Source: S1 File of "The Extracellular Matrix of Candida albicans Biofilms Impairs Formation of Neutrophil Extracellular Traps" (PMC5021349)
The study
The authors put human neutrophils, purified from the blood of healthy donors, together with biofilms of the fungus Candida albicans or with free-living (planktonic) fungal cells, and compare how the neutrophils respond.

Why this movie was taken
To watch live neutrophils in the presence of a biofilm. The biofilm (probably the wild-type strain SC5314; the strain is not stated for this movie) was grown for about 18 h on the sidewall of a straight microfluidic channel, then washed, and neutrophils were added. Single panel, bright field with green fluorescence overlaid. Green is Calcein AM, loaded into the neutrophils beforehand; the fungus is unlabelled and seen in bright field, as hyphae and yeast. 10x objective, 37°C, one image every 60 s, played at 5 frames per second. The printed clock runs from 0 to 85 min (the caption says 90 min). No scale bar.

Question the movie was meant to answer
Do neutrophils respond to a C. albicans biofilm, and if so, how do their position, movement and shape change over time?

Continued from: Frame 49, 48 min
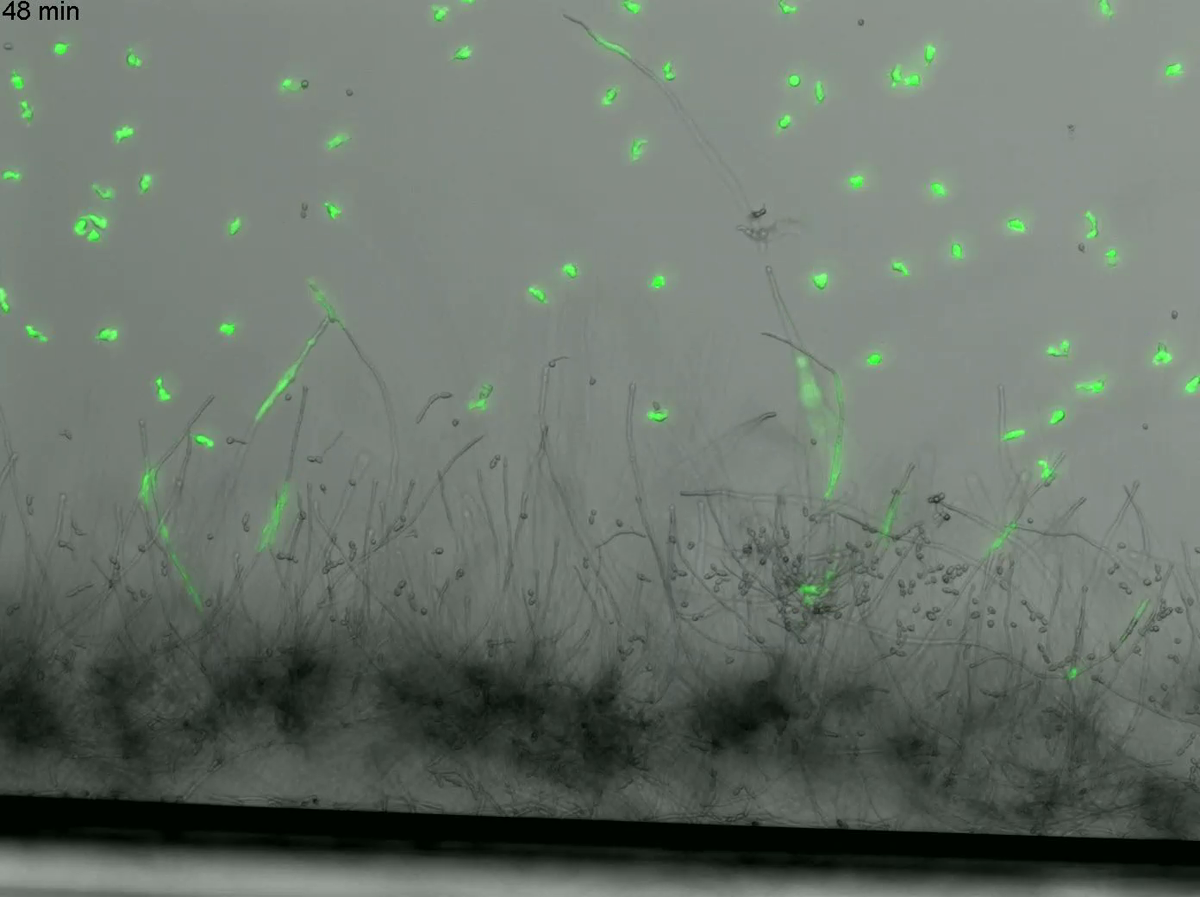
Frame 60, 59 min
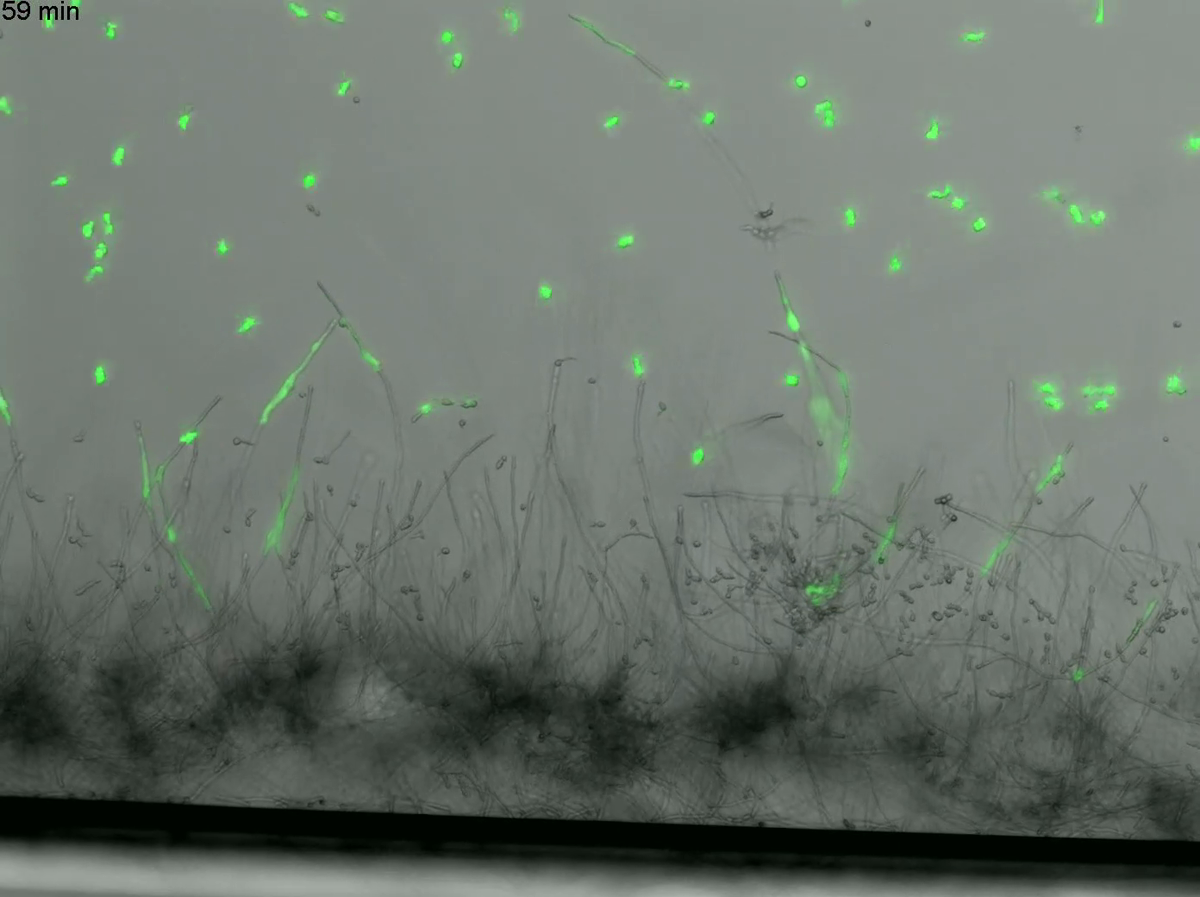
One neutrophil is now handling two pieces of fungus at once. The yeast-carrying cell returns to the short curled hypha by 50-51 min and stretches a thin calcein strand between the pair and the filament. By 59 min the filament has turned and the two pieces have been drawn closer together, with the bright cell body out on the filament. Traction along the strand is the likely cause; the yeast are wrapped by calcein signal, while the filament is too long to enclose.

Recruitment to hyphae continues by chance arrivals, some of which hold. The bare tip of the long straight filament is retaken: a neutrophil pauses there at 54 min, stretches by 56-57 min, and slides along it toward the web. A second neutrophil lingers beside the bend of the other hypha from about 51-52 min but has stepped off by 59 min. The web stays bounded, still favouring thinned, intact cells.

In the far fringe, the cell at an arching filament's tip slides back along that filament, past the place where a neighbouring occupied hypha touches it, while its neighbour stays stretched. Another strip extends outward toward its hyphal tip at 58-59 min, and a new cell takes hold of a hypha at the edge of the field.

Four or five lumen cells cluster above a bare upright hypha from 50 min, lasting longer than the last groups. They keep rearranging without growing clearly, so this is at most weak local attraction. Deeper cells stay put, and the mat remains unentered.

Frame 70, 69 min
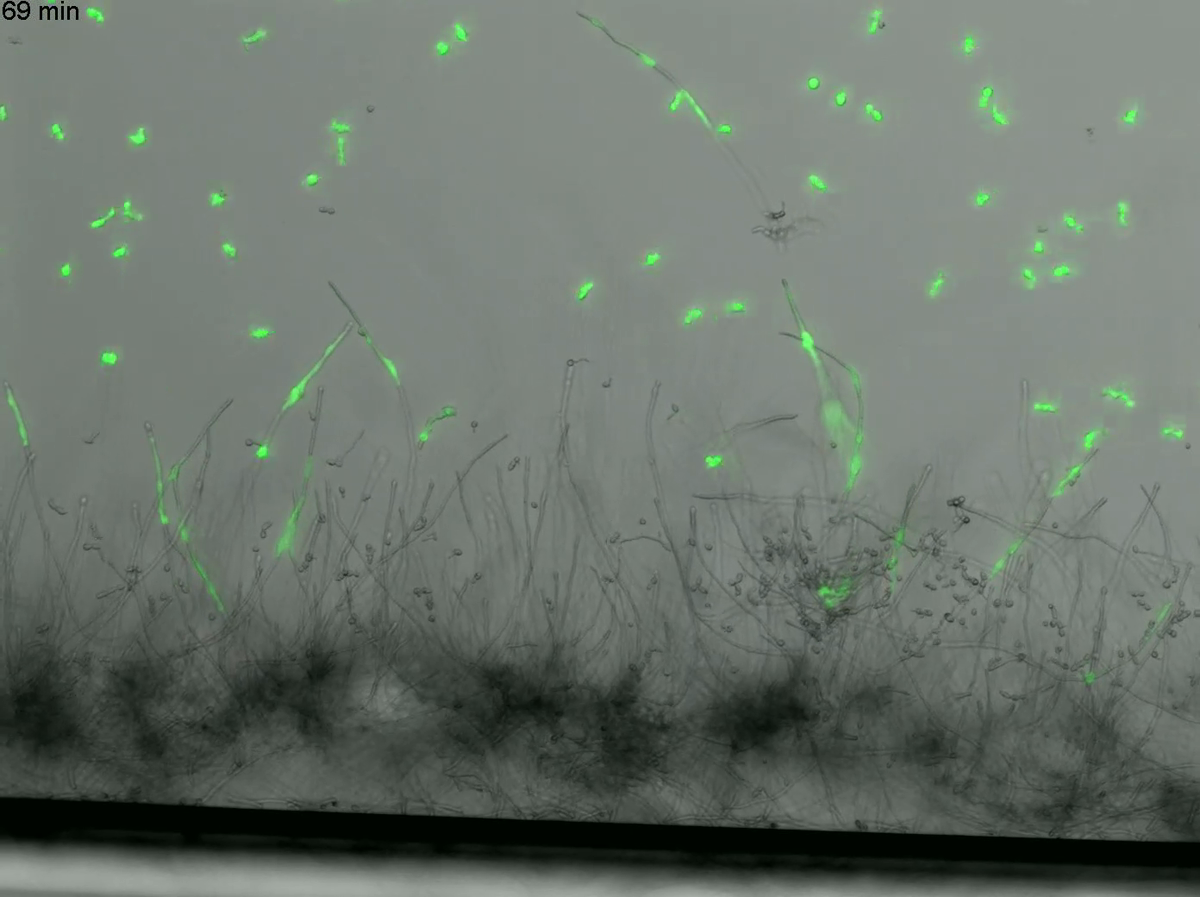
Neutrophils already holding hyphae mostly stay on them, while their reach along the biofilm edge grows by occasional new attachments. On the thin floating filament, one wandering cell stops and stretches into a bright strip by 64-67 min, while another beside it stays compact; the older strip farther along has drawn into separate bright knots. The cluster above the bare upright hypha rearranges, then has loosened by 69 min, when a cell, probably from it, lies just above the occupied hypha below. So the cluster did not become a self-amplifying swarm. Another cell that had paused near a short hypha's tip leaves.

The neutrophil holding the yeast pair and the short filament has now pulled them together: by 61-64 min they lie end to end, with calcein over both, and the joined object keeps turning to 69 min. This strengthens the case for traction by the cell on fungus that is not anchored.

In the lumen, a neutrophil beside a loose yeast thins into a faint fan at 60-62 min, and a compact, bright cell occupies that place by 63-64 min. If it is the same cell, dim calcein can reflect reversible thinning or a focus change, not lysis. The web on the long straight filament likewise persists, bounded. Deeper cells barely move, and the mat remains unentered.

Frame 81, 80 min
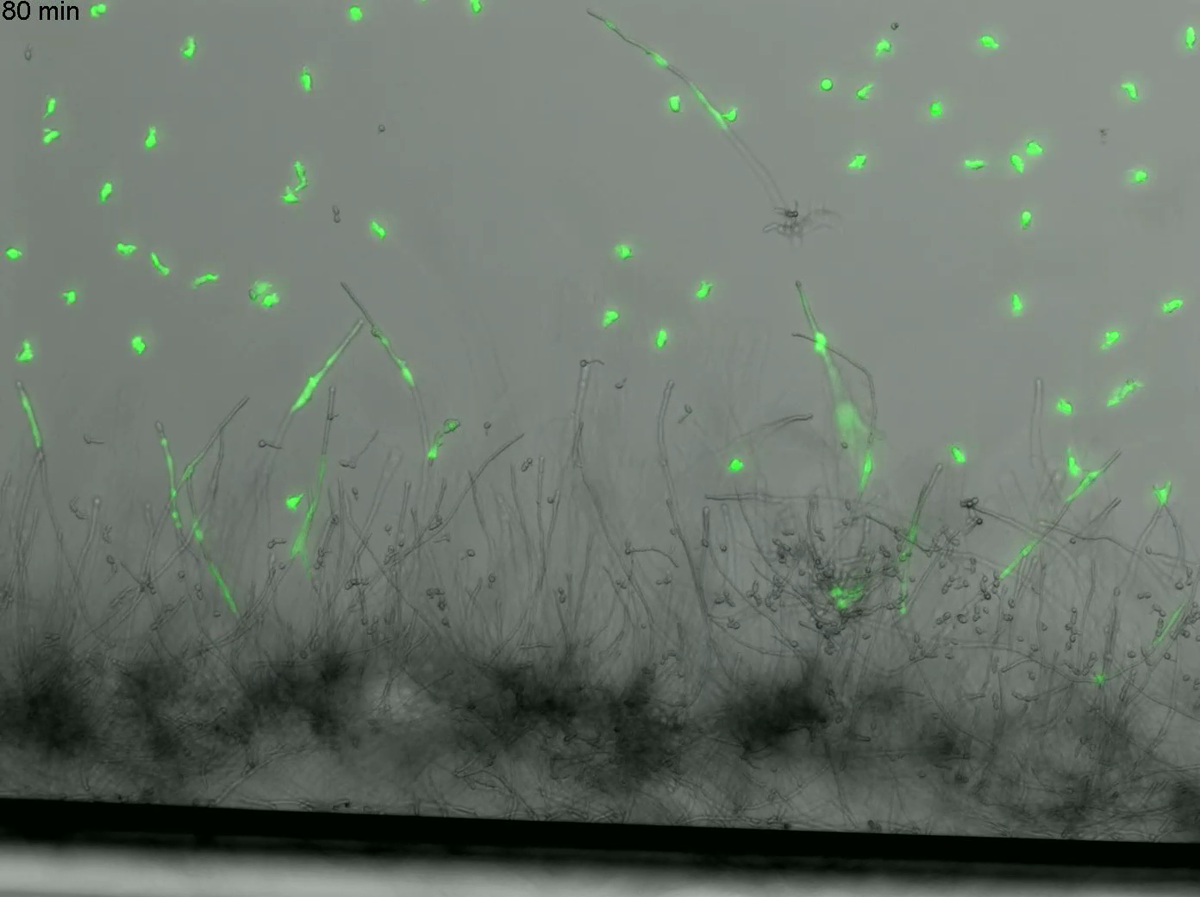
Neutrophils already gripping hyphae are holding or shortening along them while a few new cells test the fringe. On the long hypha, the cell covering the bend draws down by about 71 min and stays compact nearer the base, leaving the bend almost bare; adhesion turnover with rear contraction would produce this. The broad web beside it keeps its outline, again consistent with thinly spread, intact cytoplasm.

Contact still only sometimes holds. A neutrophil at the base of one long strip moves to the neighbouring hypha by about 73-74 min and remains against the cell stretched there. A lumen cell drifts slowly toward the fringe from 71 min and by 80 min lies near a hyphal tip, while another has just reached a tip farther along; neither has spread yet.

Most lumen cells remain bright and motile, forming pairs that separate, so neither exhaustion nor widespread lysis explains the missing swarm. The biofilm probably offers too little long-range signal, or cells respond poorly to it. The basal mat remains unentered.

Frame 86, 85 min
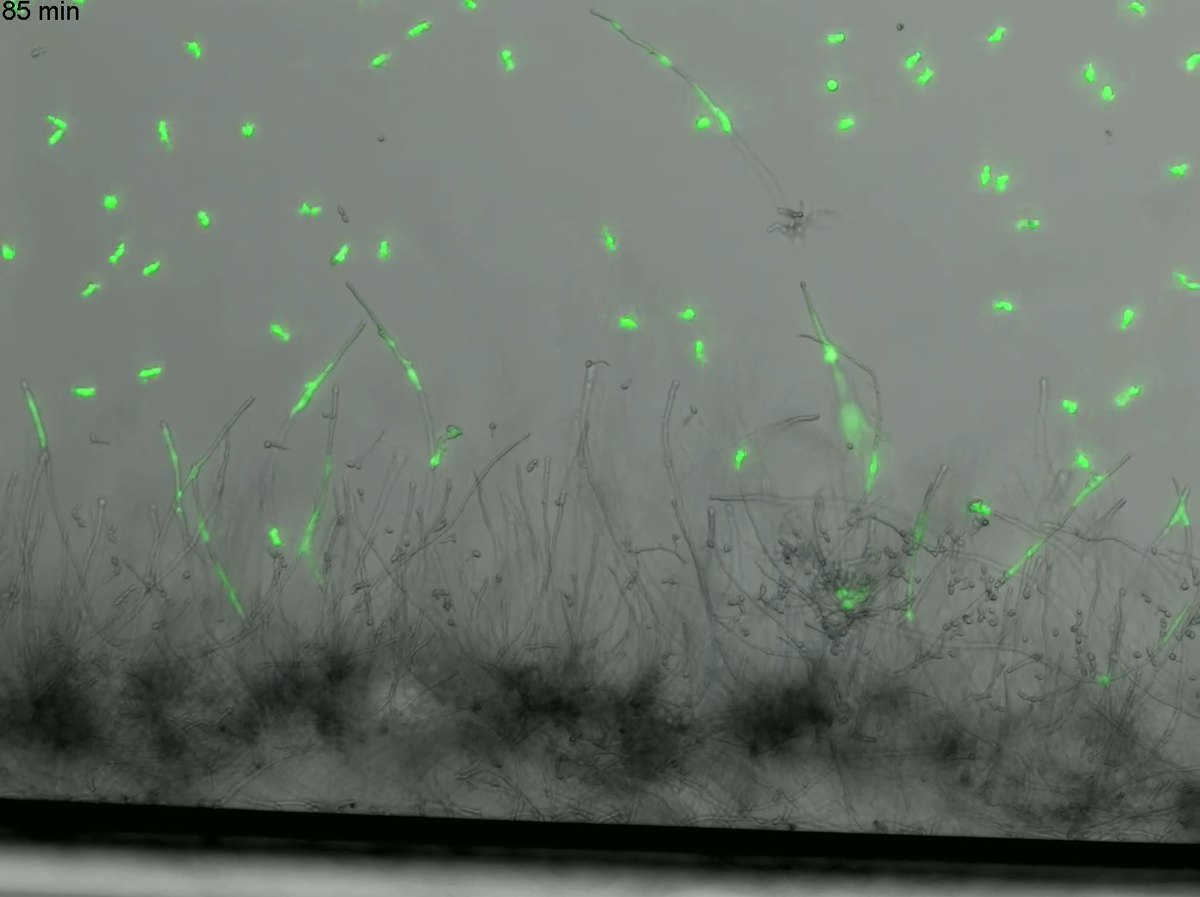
The two neutrophils that had just reached the fringe now engage it, showing that lumen cells still recognise exposed fungus after 85 min. One beside a hyphal tip crawls to the yeast cluster on a neighbouring filament by 83 min and is compact over it by 84-85 min, probably attempting uptake. The other spreads from 82 min into a forked shape straddling two converging hyphae, as leading edges on both would produce. Another briefly touches a stretched cell, then steps off by 85 min, so contact remains selective.

The established strips and bounded web hold, and deeper cells barely move. In the lumen, a clump disperses while bright cells keep wandering.

Over the whole movie, then, neutrophils respond locally and according to target size: hyphae convert searching into adhesion and stretching, often with bending of the filament, whereas a loose yeast pair was picked up and carried. Recruitment never becomes a swarm and the basal mat remains unentered, although other work finds C. albicans hyphae potent swarm triggers (PMC12256248). Matrix effects or weak relay signalling could explain the difference. Retained calcein argues against widespread lytic death, but cannot exclude NET release without lysis, and fungal killing is untested here.

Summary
C. albicans presents neutrophils with a dense basal mat fringed by hyphae too long to engulf. Neutrophils search by crawling, probably through cycles of front protrusion and rear contraction, at about half a body length per minute, and contact can convert search into adhesion and spreading. At 0 min nearly all lie in the lumen, with one already stretched on a fringe hypha. From 5 to 20 min cells line two long projecting filaments and several fringe hyphae, and the two long filaments bend as they are occupied. By 29-40 min more hyphae are occupied, including the floating filament, and one cell picks up a yeast pair and carries it off. From 41 min some attached cells slide along hyphae, often toward the base, while others let go; the yeast carrier returns to a short filament and draws the two pieces together by 61-64 min. Chance arrivals continue to 85 min, when a forked cell straddles two hyphae. Lumen groups form and disperse, including the 50-69 min cluster, without becoming a swarm. No cell visibly enters the basal mat. Most cells keep their calcein, so widespread lysis is unlikely; in the companion movie from 3 h, few cells take up propidium iodide.

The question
Neutrophils do respond, locally. Position: objects at or among the hyphae rise from about 9 at 0 min to about 20 by 69-85 min (approximate, because thin strips split and merge), while about 50 remain in the lumen. Movement: lumen paths wander, with a weak excess of steps toward the biofilm in the first 20 min (about a tenth of a body length per minute) that mostly fades later; attached cells stay, slide or detach. Shape: compact or two-lobed cells become strips up to several body lengths long, or broad, dim sheets. The movie answers clearly for contact-dependent behaviour, but only partly overall. Without a fungus-free comparison it cannot show that the early bias is chemotaxis rather than residual flow, or how much of the response is biofilm-specific; NET release and killing are not measured.

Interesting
First, occupied hyphae move. One long filament's tip swings by about a body length between 7 and 8 min just after a cell attaches, and its neighbour's tip is drawn baseward by about a body length or more from 13 to 19 min, which growth cannot do. Neutrophils probably pull on hyphae (moderate to high confidence), as macrophages do when they fold hyphae through β2-integrin and actomyosin (PMC8053999). Tracking occupied against bare hyphae, with myosin or actin inhibitors, would test this and whether it damages the wall.

Second, neutrophils spread along long filaments but one captures a loose yeast pair (32-35 min), still holds it at 47 min, then bridges it to a short filament and pulls the two together. Size or anchorage may decide between uptake and spreading (capture fairly sure, full engulfment moderate). Confocal imaging with a membrane dye and labelled fungus would separate enclosure from dragging.

Third, a broad, faint calcein patch forms along a long filament by 16 min, and a second cell makes the same change on that filament from 40 min, after which the two merge into one bounded web. It probably reflects extremely thin, living cytoplasm (moderate confidence); because the cells merge, the first patch alone cannot be followed to 85 min. Membrane dye plus an impermeant DNA dye would separate thinning from leakage or NETs.

